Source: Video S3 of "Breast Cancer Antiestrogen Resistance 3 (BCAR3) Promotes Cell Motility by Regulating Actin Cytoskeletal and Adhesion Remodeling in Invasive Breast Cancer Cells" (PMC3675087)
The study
The authors change the amount of BCAR3 in cultured human breast cancer cell lines, by siRNA depletion or by inducible expression, and examine membrane protrusion, cell movement, the actin cytoskeleton, cell adhesions and signalling by the GTPases Rac1 and RhoA.

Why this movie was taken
It is the comparison condition for a movie of cells overexpressing BCAR3. The cells are MCF-7, which normally express little BCAR3, carrying a Myc-BCAR3 gene under a tetracycline-regulated (Tet-off) promoter. Here doxycycline (1 µg/ml, 72 hours) keeps that gene off, so only endogenous BCAR3 is present. Cells were plated on fibronectin (10 µg/ml) overnight and filmed at 37°C. Single panel, differential interference contrast (DIC) with a 20× objective; no fluorescent marker, grey levels show cell relief. One frame every 30 s for 1 hour. No scale bar or clock is visible in the first and last frames.

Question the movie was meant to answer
How do the edges and positions of these cells change over an hour when BCAR3 is at its endogenous level?

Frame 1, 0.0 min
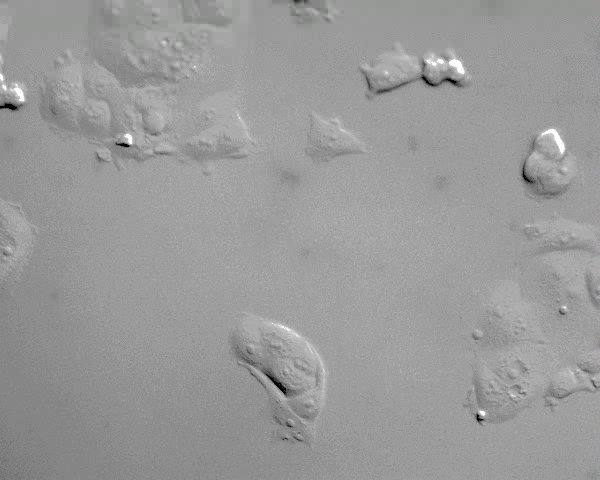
These MCF-7 breast cancer cells are spread on fibronectin, which they grip mainly through integrins, and they hold one another through E-cadherin junctions, so this line typically grows as epithelial islands. A cell edge advances when Rac1 drives Arp2/3-branched actin into a lamellipodium that new adhesions anchor; RhoA-driven myosin contraction opposes this, pulling edges back and stabilising adhesions. In other work, BCAR3 binds the adhesion scaffold p130Cas and enhances Src–Cas signalling, a route to Rac1. Doxycycline keeps the transgene silent here, so the hour tests how far edges and cell bodies move with only the low endogenous BCAR3.

At the start most cells sit in cohesive groups with open substrate between them. The large islands are thin and well spread, with low relief and nuclei visible in places, whereas the compact cluster in the lower middle is thicker, with a smooth, arched outer border that suggests tension along its edge. A few cells are isolated or paired: one is flat and angular, probably held at its corners by adhesions. The tall, strongly refractile bodies beside the pair and on the small cluster in the close-up are poorly spread; they could be loosely attached, mitotic or dying cells. A thin skirt at that cluster's base may be a lamella, but one frame cannot show whether it is advancing.

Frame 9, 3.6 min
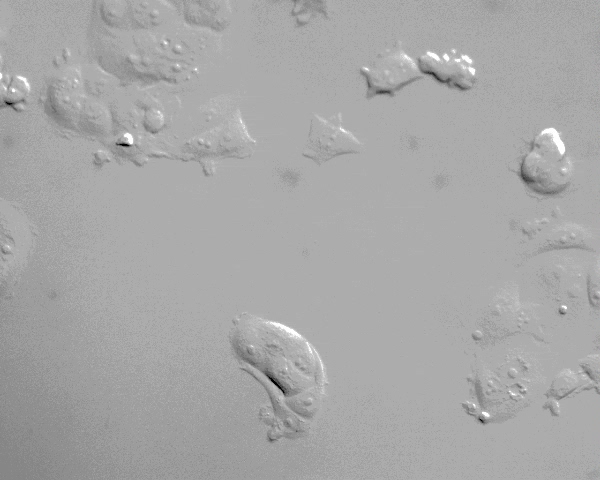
The cells are remodelling their edges without moving: over these few minutes no nucleus or cell body shifts appreciably. The isolated angular cell keeps its main corners while its lower border draws into a concave arc and the lower corner away from its tapered tip becomes more pointed; the rounded bump on its upper side becomes a narrow spike. Concave arcs between held points suggest adhesions resisting actomyosin tension, with little lamellipodial push, although the image also sharpens, which exaggerates fine edges. At the narrow end of the compact cluster, the ragged thin margin gathers into rounded knobs, probably small blebs or retracting edge, while its arched border holds.

The refractile body beside the pair changes fastest, going from a few large lobes to an elongated chain of many small ones. This is blebbing, in which cortical contraction pushes membrane out where it detaches from actin. That makes a stressed, dying or poorly attached cell likelier than a smooth, rounded mitotic one.

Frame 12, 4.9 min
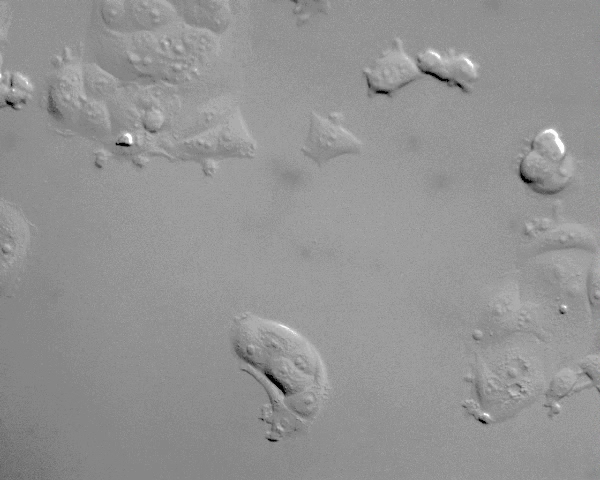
The cells keep cycling small protrusions at fixed sites while their bodies and main adhesions stay put. The refractile body beside the pair reverses its earlier change: its many small lobes give way, mostly in the second half of the interval, to two broad, smoother ones. This fits blebs being pulled back as actin and myosin reassemble beneath the membrane, a cycle that takes about a minute or two in other cells. The body therefore still has an active, contractile cortex; whether it is dying remains open.

The isolated angular cell keeps its corners and concave lower edge, but the spike on its upper side shortens and swells into a rounded knob. I earlier described a bump becoming a spike; that now looks like one phase of a local fluctuation, perhaps a bleb or small ruffle, not steady remodelling. The compact cluster's arched border holds, and no broad lamellipodium clearly advances, although shifting image contrast limits comparison of the thinnest margins.

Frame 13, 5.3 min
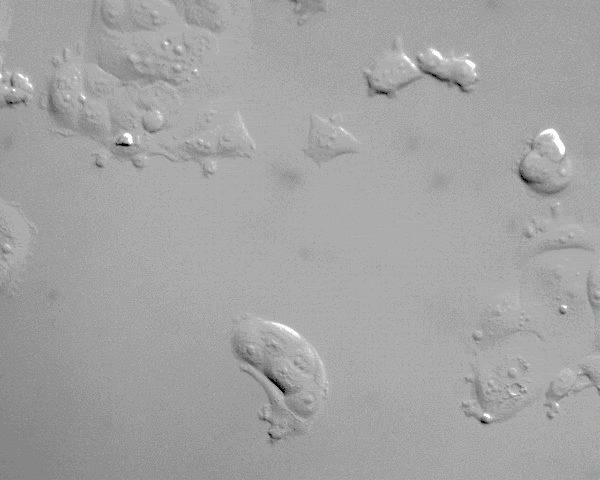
Over this roughly half-minute step the cells hold their positions, and only the blebbing body clearly changes. Beside the pair, its two broad, smooth lobes break up into smaller, more angular ones, and a knob stands out at its far lower end. Cortical contraction is probably still forcing out new blebs as older ones are pulled back. Its attached neighbour keeps its outline and upper spike, so this activity is not spreading across their contact.

The angular cell's upper knob looks smaller, but fading contrast makes its retraction uncertain; its corners and concave lower border stay fixed. At the left edge of the field, a spread cell has a thin, ragged rim around its granular, thicker body, probably a lamella. The rim is easier to see now, but its outer border has not measurably advanced. The brighter, flatter image accounts for most of the difference, so it is not evidence of Rac1-driven protrusion.

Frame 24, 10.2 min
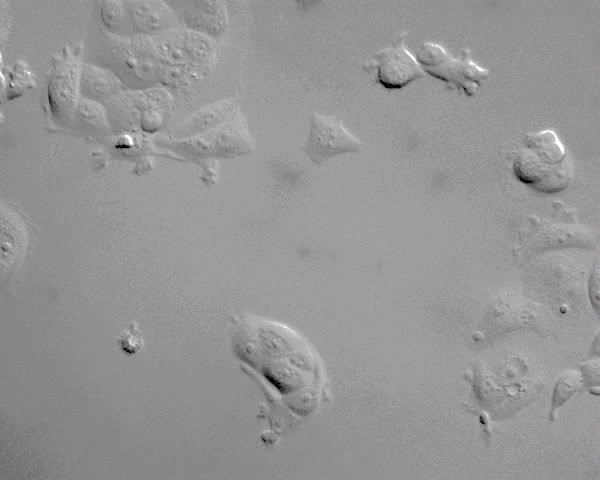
The attached cell of the pair is now partly losing its grip: its broad outer side draws inward and its body becomes rounder and thicker, leaving thin, ragged extensions on the substrate. The rounding builds gradually over the interval. Actomyosin contraction is probably outpulling weakened adhesions, with the extensions left as retraction fibres. Its blebbing partner, still in contact, grows longer and sends short knobs from its far end, so the neighbour's stability noted at 5.3 min did not last.

Beside the small, tall cluster, a thin, irregular skirt becomes visible farther out, suggesting modest, local lamellar spreading, though changing focus makes its extent uncertain. The angular cell's upper spike re-forms, then disappears by the end while its corners hold, supporting local fluctuation over sustained advance. Islands stay in place. The small refractile body that enters the open area travels too fast for crawling and is probably a loose cell or fragment drifting in the medium.

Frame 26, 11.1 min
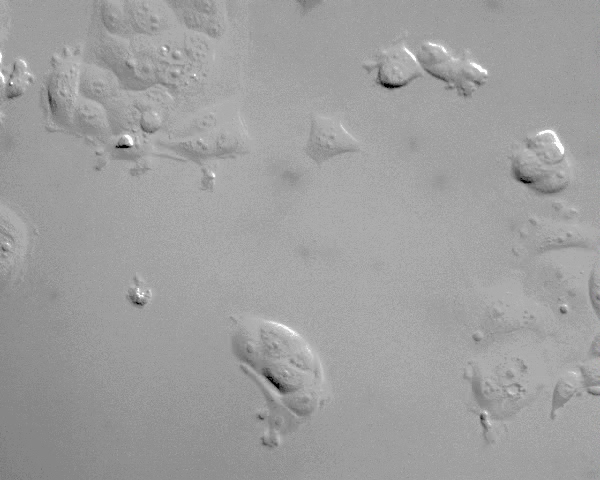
The attached cells stay anchored over this minute, and the only large displacement is the loose refractile body's passive drift. It crosses about one cell width of open substrate in under a minute, keeping its granular shape and short appendage with almost no turning. Crawling would need repeated protrusion and adhesion and takes epithelial cells far longer, so flow in the medium probably carries it, and it says nothing about BCAR3-dependent motility.

In the pair, the partly rounded cell keeps its contracted body and ragged extensions, neither respreading nor detaching, so its remaining adhesions still hold. Its partner keeps blebbing: the knobs at its far end shorten and regroup into a broader, lumpy lobe. The angular cell's corners and the compact cluster's arched border stay fixed. Nuclei and granules in the islands look clearer, but a focus shift explains that, so no lamellipodial advance can be claimed.

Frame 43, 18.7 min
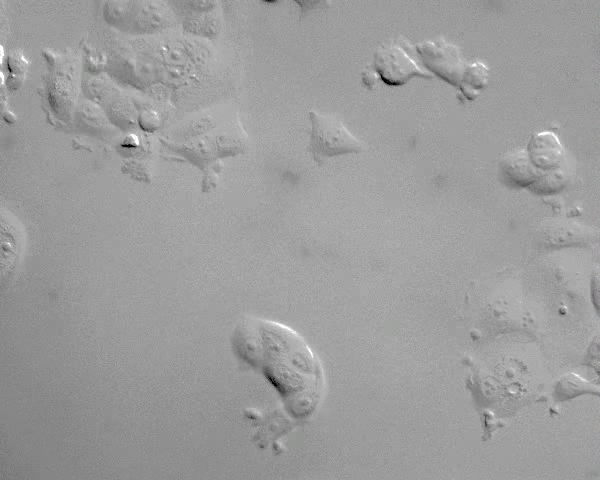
Contractile tension now outpulls local adhesions at several cell edges, while nuclei and most bodies stay where they were. On the compact cluster's concave side, a taut strand of cell edge running down to its narrow end disappears between about 15 and 16 min, too fast for gradual remodelling. It probably lost an anchor and recoiled under actomyosin tension. The thin tail below becomes a ragged patch tipped with knobs, yet the opposite arched border holds. In the lower-right group, a spindle-shaped cell likewise pulls in its tapered end and rounds up, leaving a small remnant on the substrate.

Spreading is slower and local: a thin, ragged patch widens beneath the upper-left island, and one cell of the small tall cluster bulges outward by about two-fifths of its own width, lowering as it goes. The pair stays joined. Besides its blebbing far end, the partner now raises small blebs along its upper border near the contact. The loose body slows sharply from about 16 min as it tumbles across the island, then keeps moving, so it touches the cells without firmly attaching, still as expected of passive drift.

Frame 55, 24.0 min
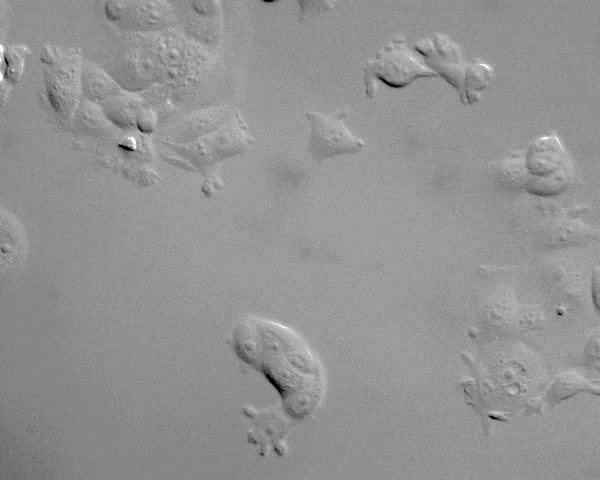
The cells now rebuild some edges that tension had withdrawn, and one spreads visibly onto open fibronectin. In the lower-right group, the spindle-shaped cell that had rounded up gradually pushes a tapering process back over the lost ground until it reaches or overlaps its flat neighbour, so the retraction at 18.7 min was reversible, probably by new actin-driven protrusion and adhesion. Beside the small tall cluster, the bulging cell flattens until its nucleus and nucleoli show through, the sign of a body lowering onto new adhesions. Beneath the upper-left island, the ragged patch and the strip beside it broaden into a more continuous thin sheet, consistent with slow lamellar spreading. The flat cell at the island's open side forms short folds along its outer edge, perhaps ruffles that failed to attach.

The angular cell keeps its corners while its upper spike returns and its tapered tip swells into a knob, more local cycling. In the pair, blebs now line the upper borders of both cells as well as the far end, and the outer extension of the partly rounded cell lengthens into a narrow tail without moving the body. The compact cluster's knobbed patch now shows a nucleus, so it is a flattened cell, below the steady arch.

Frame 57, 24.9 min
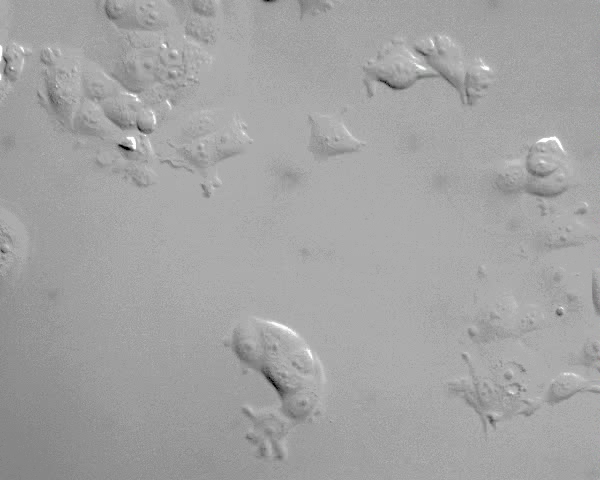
The cells keep their footholds over this minute and rework only small pieces of their margins, with no nucleus or cell body changing position. The angular cell's swollen tip narrows back to a point within the first half-minute and its upper spike fades, while its corners stay fixed. This fast reversal fits a bleb or small ruffle being pulled back, not an advancing lamellipodium.

In the pair, the far end breaks from smooth lobes into smaller knobs, so cortical blebbing continues. A raised lobe also grows at the upper-left island's lower border, probably a new bleb or ruffle. In the lower-right group, a steep fold at the flat cell's lower edge swings round and shrinks into a pointed corner, perhaps a ruffle collapsing. The neighbouring spindle-shaped cell keeps its rebuilt process.

The flat cells' margins look thinner and more broken, but focus and brightness shift too, so retraction cannot be claimed. The open substrate remains unoccupied, and the left-edge cell's lamella does not measurably advance.

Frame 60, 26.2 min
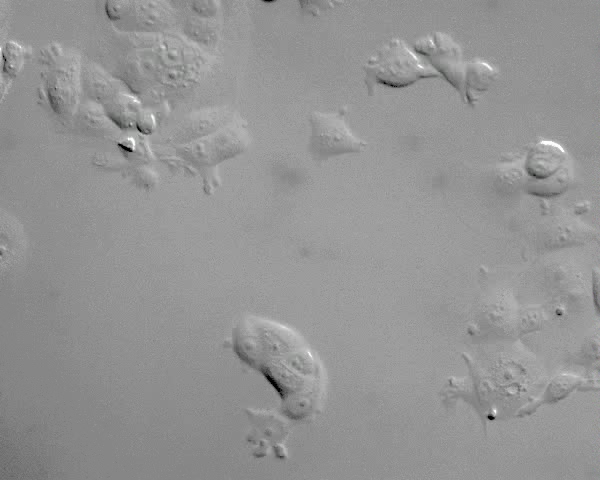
The cells keep turning over small protrusions at fixed sites, and no nucleus or cell body moves. The pair's blebbing end shows this best: its knobs persist for most of the interval, then give way in the last half-minute to one broad, smooth lobe. Cortical contraction probably inflated a single large bleb there or merged smaller ones, repeating the alternation seen since 4.9 min.

The angular cell regrows its upper spike as a small knob within half a minute and keeps it, with its corners unmoved. At the flat lower-right cell's pointed corner, a compact refractile bead appears and grows, perhaps a bleb or collapsing ruffle, while its opposite ragged extension becomes knobbed. The compact cluster's trailing patch keeps its footing as its finger-like tips round into two knobs, suggesting local retraction without detachment.

The open substrate stays empty and the left-edge cell's lamella does not advance; shifting focus and brightness prevent judging the faintest margins.

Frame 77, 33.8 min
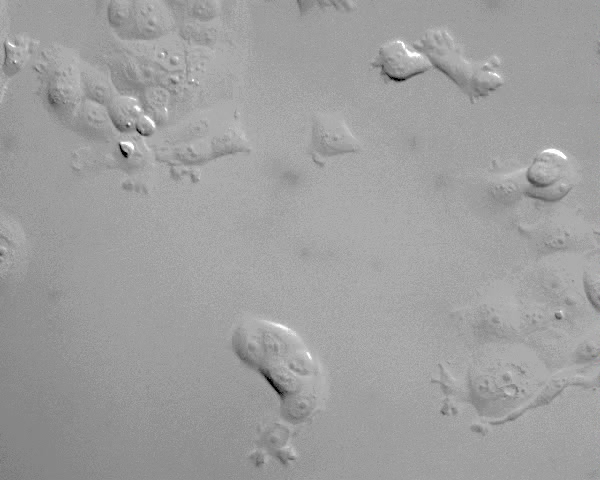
The cells pull in some edges and spread others, while their islands shift only slightly. The pair's partly rounded cell loses more of its grip: over several minutes it draws in its outer tail and compacts into a smooth, thick body with only short fibres, as expected if actomyosin tension outpulls failing adhesions. It stays tethered to its partner, whose broad bleb splits into knobs again.

Spreading is clearest in the lower-right group, where the spindle-shaped cell flattens and extends its process along the flat neighbour's lower border to the beaded corner, while that neighbour withdraws its upper spike and rounds its outline. Below the small tall cluster, knobs give way to a thin, curved sheet, probably a small lamella, though focus affects its visibility. On that cluster the refractile body slides down by about a fifth of its own width as the cells beneath it flatten. The island's open-side cell retracts its downward process and narrows, and its nucleus creeps along the island's lower border by about a quarter of its diameter.

The angular cell loses its upper spike and forms a knob at its lower corner, so its protrusion sites do shift. The compact cluster's flattened trailing cell keeps knobs at its outer tips around a steady nucleus.

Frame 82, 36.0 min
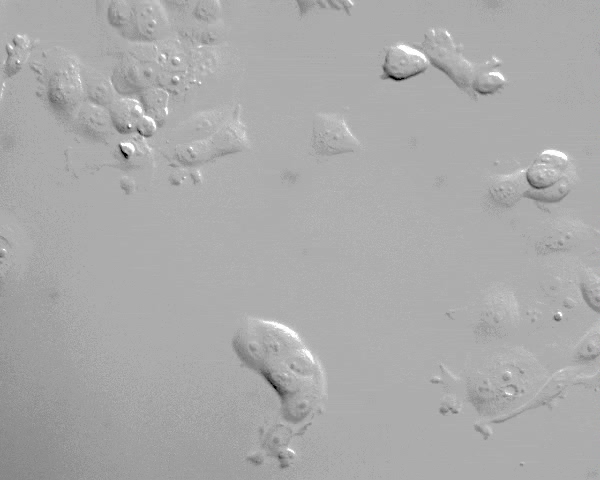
The cells continue to withdraw small protrusions and form others at anchored margins, and no nucleus or island measurably changes position. The pair's partly rounded cell draws in most of its short outer fibres and becomes a smoother, compact body, extending the loss of grip seen at 33.8 min. It stays close to its partner, probably still tethered. The partner's far end swells from knobs into a smooth lobe by the end, with one small projection beside it, so its bleb cycle continues.

The angular cell shortens its lower knob from about 34.7 min and has lost it by 36.0, while its corners hold. Having stood for about four minutes, that knob outlasted a typical bleb, so it was probably a small actin-supported protrusion that never anchored. The island's open-side cell sharpens the narrow spike at its outer corner. Elsewhere along the island's lower border, a row of knobs gathers into one, perhaps retracting edge. The compact cluster keeps its arch while its trailing cell's tips are remodelled.

The sharper, flatter final image makes the thin sheet beside the island hard to judge, so its spreading cannot be claimed.

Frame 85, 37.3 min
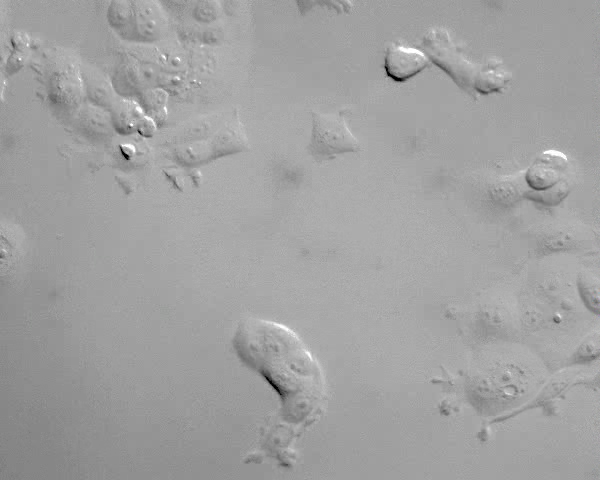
The cells go on remodelling small margin protrusions over this minute or so, while nuclei, islands and main footholds stay fixed. In the pair, the partner's smooth end lobe breaks up into a crown of small knobs, mostly in the last half-minute, so contraction and membrane repair at its cortex probably continue. The partly rounded cell draws in its last obvious outer fibre and becomes smoother, yet stays beside its partner, neither detaching nor respreading.

The angular cell regrows its upper spike by 36.9 min and keeps it, while the borders between its corners look more concave, consistent with tension between held adhesions. Below the upper-left island, rounded knobs become pointed, ragged tabs; they may be flattening onto the fibronectin or being drawn out as the edge pulls back. A small tab also stands out more along the lower-right spindle-shaped cell's process. A focus and brightness shift exaggerates these thin edges, so none shows sustained lamellipodial advance, and the open substrate remains uncolonised.

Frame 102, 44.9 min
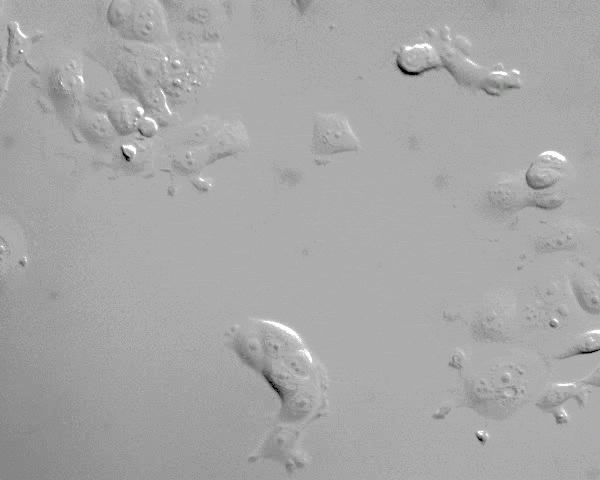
Contraction breaks one long attachment while the pair travels as a unit. In the lower-right group, the spindle-shaped cell's long process thins and is lost between about 39 and 41 min, and the rest draws back into a knobbed clump beside its body, as expected when a process under actomyosin tension loses its outer adhesions. The bead near its former tip predates the break and stays beside the flat cell's margin on a faint thread, so it is probably the flat cell's own appendage. A second, separate spindle above also thickens and tapers.

The pair's rounded cell briefly puts out small knobs, then moves by nearly a third of its own width, mostly at 41–43.5 min. Its partner's blebbing far end advances over the interval by about the same distance, so the two cells move together and neither is simply drawn toward the other. No broad lamellipodium leads; traction by the partner's front and release at the rounded rear probably combine.

The island's open-side cell slides farther along the lower border by about a third of a nucleus. The compact cluster's trailing cell smooths into an angular sheet around its nucleus, while new knobs form at the opposite end. The angular cell holds its corners.

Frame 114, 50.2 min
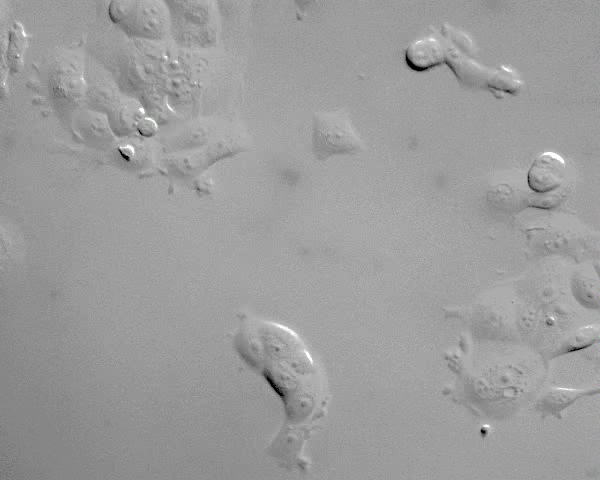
Contraction is now withdrawing exposed processes, and two cell bodies shift as edges let go. In the pair, the rounded cell and its contact move a further fifth or so of its width while the partner's far end hardly advances, so the partner shortens; traction through their contact is likelier than crawling by the rounded cell. The far end keeps cycling its blebs and the partner's near end broadens into a rounded fan.

The compact cluster's flattened trailing cell loses its outer corner by about 47–48 min, and its nucleus slides about half its own diameter away from that side, as if an adhesion released and tension on the other side took up the slack. In the lower-right group, the flat cell shortens its ragged extension into knobs, and its neighbour draws in its hanging knob to become a smooth, taut spindle; the bead stays just off the flat cell's margin.

Protrusion is limited. The angular cell's small lower outgrowth gives way to a blunt point, and the cell below the small tall cluster shows a thin margin with a short fold, perhaps a ruffling lamella. From the upper-left island's lower border, fine straight streaks reach over open fibronectin from about 47.6 min and persist through focus changes, so they are probably ridges or fibres of a thin sheet.

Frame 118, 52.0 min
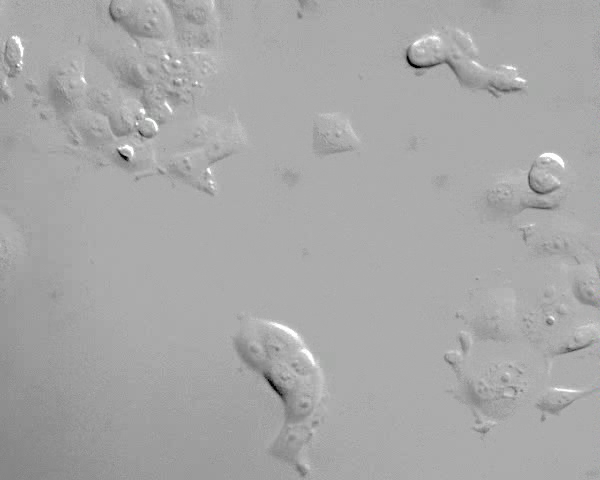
The cells mostly continue to withdraw or reshape small protrusions, while islands and nuclei stay in place. The angular cell pulls in the blunt point on its lower border, leaving a nearly straight edge between unmoved corners, probably because tension took up a protrusion that never anchored firmly. In the lower-right group, the flat cell's ragged extension gathers into smoother, rounded knobs.

Below that cell, the refractile bead loses height from about 51.1 min and becomes a ragged tab that appears to join the cell's lower margin. A thin membrane link has probably persisted there, although the flat cell may also have reached out to it.

At the upper-left island's lower border, a knobbed protrusion becomes a taller, pointed tab, mostly in the last half-minute. The pair's rounded cell makes no further measurable advance, while its partner's far end keeps reshaping. The last frame's focus shift sharpens these edges, so I claim no lamellipodial advance.

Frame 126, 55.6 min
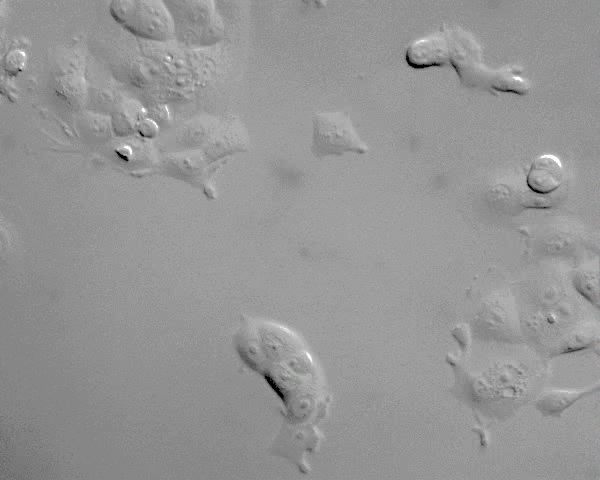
Most cells hold their positions while narrow processes grow or thin out at exposed corners. The angular cell's tapered tip begins to lengthen at about 53 min and becomes a short stalk ending in a knob by 54.7 min, while its other corners stay put. Pressure from cortical contraction or local actin assembly could drive this outgrowth; at a tip that has swollen and narrowed before, it is not yet sustained advance.

At the upper-left island's lower border, the tall pointed tab collapses through several knobs into a slender stalk with one rounded end, probably as tension withdraws most of the tab while its tip stays attached. The fine straight streaks beside this border become stronger and fan out over about two nuclear diameters of fibronectin. They persist through focus changes, so a thin, ridged sheet or a set of fibres is real, though its outer limit is unclear. Below the flat lower-right cell, the ragged tab draws out into a narrow, branched process on a thin stem, supporting its connection to that cell.

The compact cluster's trailing cell gains knobs along its outer side, and its nucleus slides toward them by nearly half its diameter, so the body is moving that way. The pair edges slightly onward as its blebbing end reshapes.

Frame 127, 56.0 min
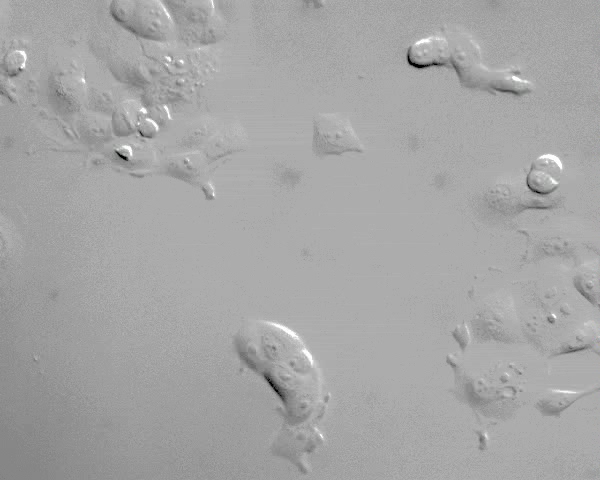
The cells keep their positions over this half-minute and only reshape the tips of small protrusions. The angular cell's knobbed tip shrinks to a point while its other corners hold, so the outgrowth described at 55.6 min was probably another bleb or small ruffle being drawn back, not the start of sustained advance. In the pair, the partner's far end smooths from separate knobs into a more tapered lobe, consistent with continued bleb turnover, and the rounded cell does not move closer. Below the flat lower-right cell, the branched process gathers into a more compact end on its thin stem.

On the small tall cluster, the groove between the two lobes of the refractile body looks sharper, but the lobes were already distinct and focus shifts in the same step, so this is not a new separation. They could be two poorly attached neighbours or daughter cells; nothing in this interval shows a division. The open substrate gains no cell, and the left-edge cell's lamella does not measurably advance.

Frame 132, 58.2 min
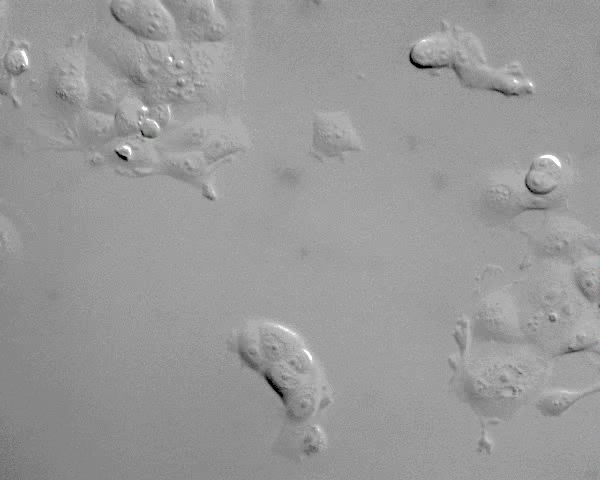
The compact cluster's trailing cell rounds up and withdraws part of its flattened edge. From about 56.4 min its body gathers on the side toward which its nucleus had slid, becoming a thick, granular mound that hides the nucleus by 57.3 min; its pointed tail is drawn in, leaving only a faint sheet. Tension probably outpulled the outer adhesions, although early blebbing from stress could look similar.

The isolated angular cell opens a new protrusion site on its lower border. That border was nearly straight; a small tab appears at about 57.3 min, broadens, and becomes two or three ragged tabs by 58.2 min, as the tapered tip shortens. Local actin assembly or small blebs could produce this. It repeats the cell's shifting, short-lived protrusions, and so far covers only a narrow strip of fibronectin.

In the pair, the partner's far end breaks into knobs again and small projections rise beside it, while the broad, knobbed fan near the contact persists, so both ends remain active. A small knob also forms beneath the rounded cell.

On the small tall cluster, the groove between the two lobes softens with focus, which says nothing about their identity.

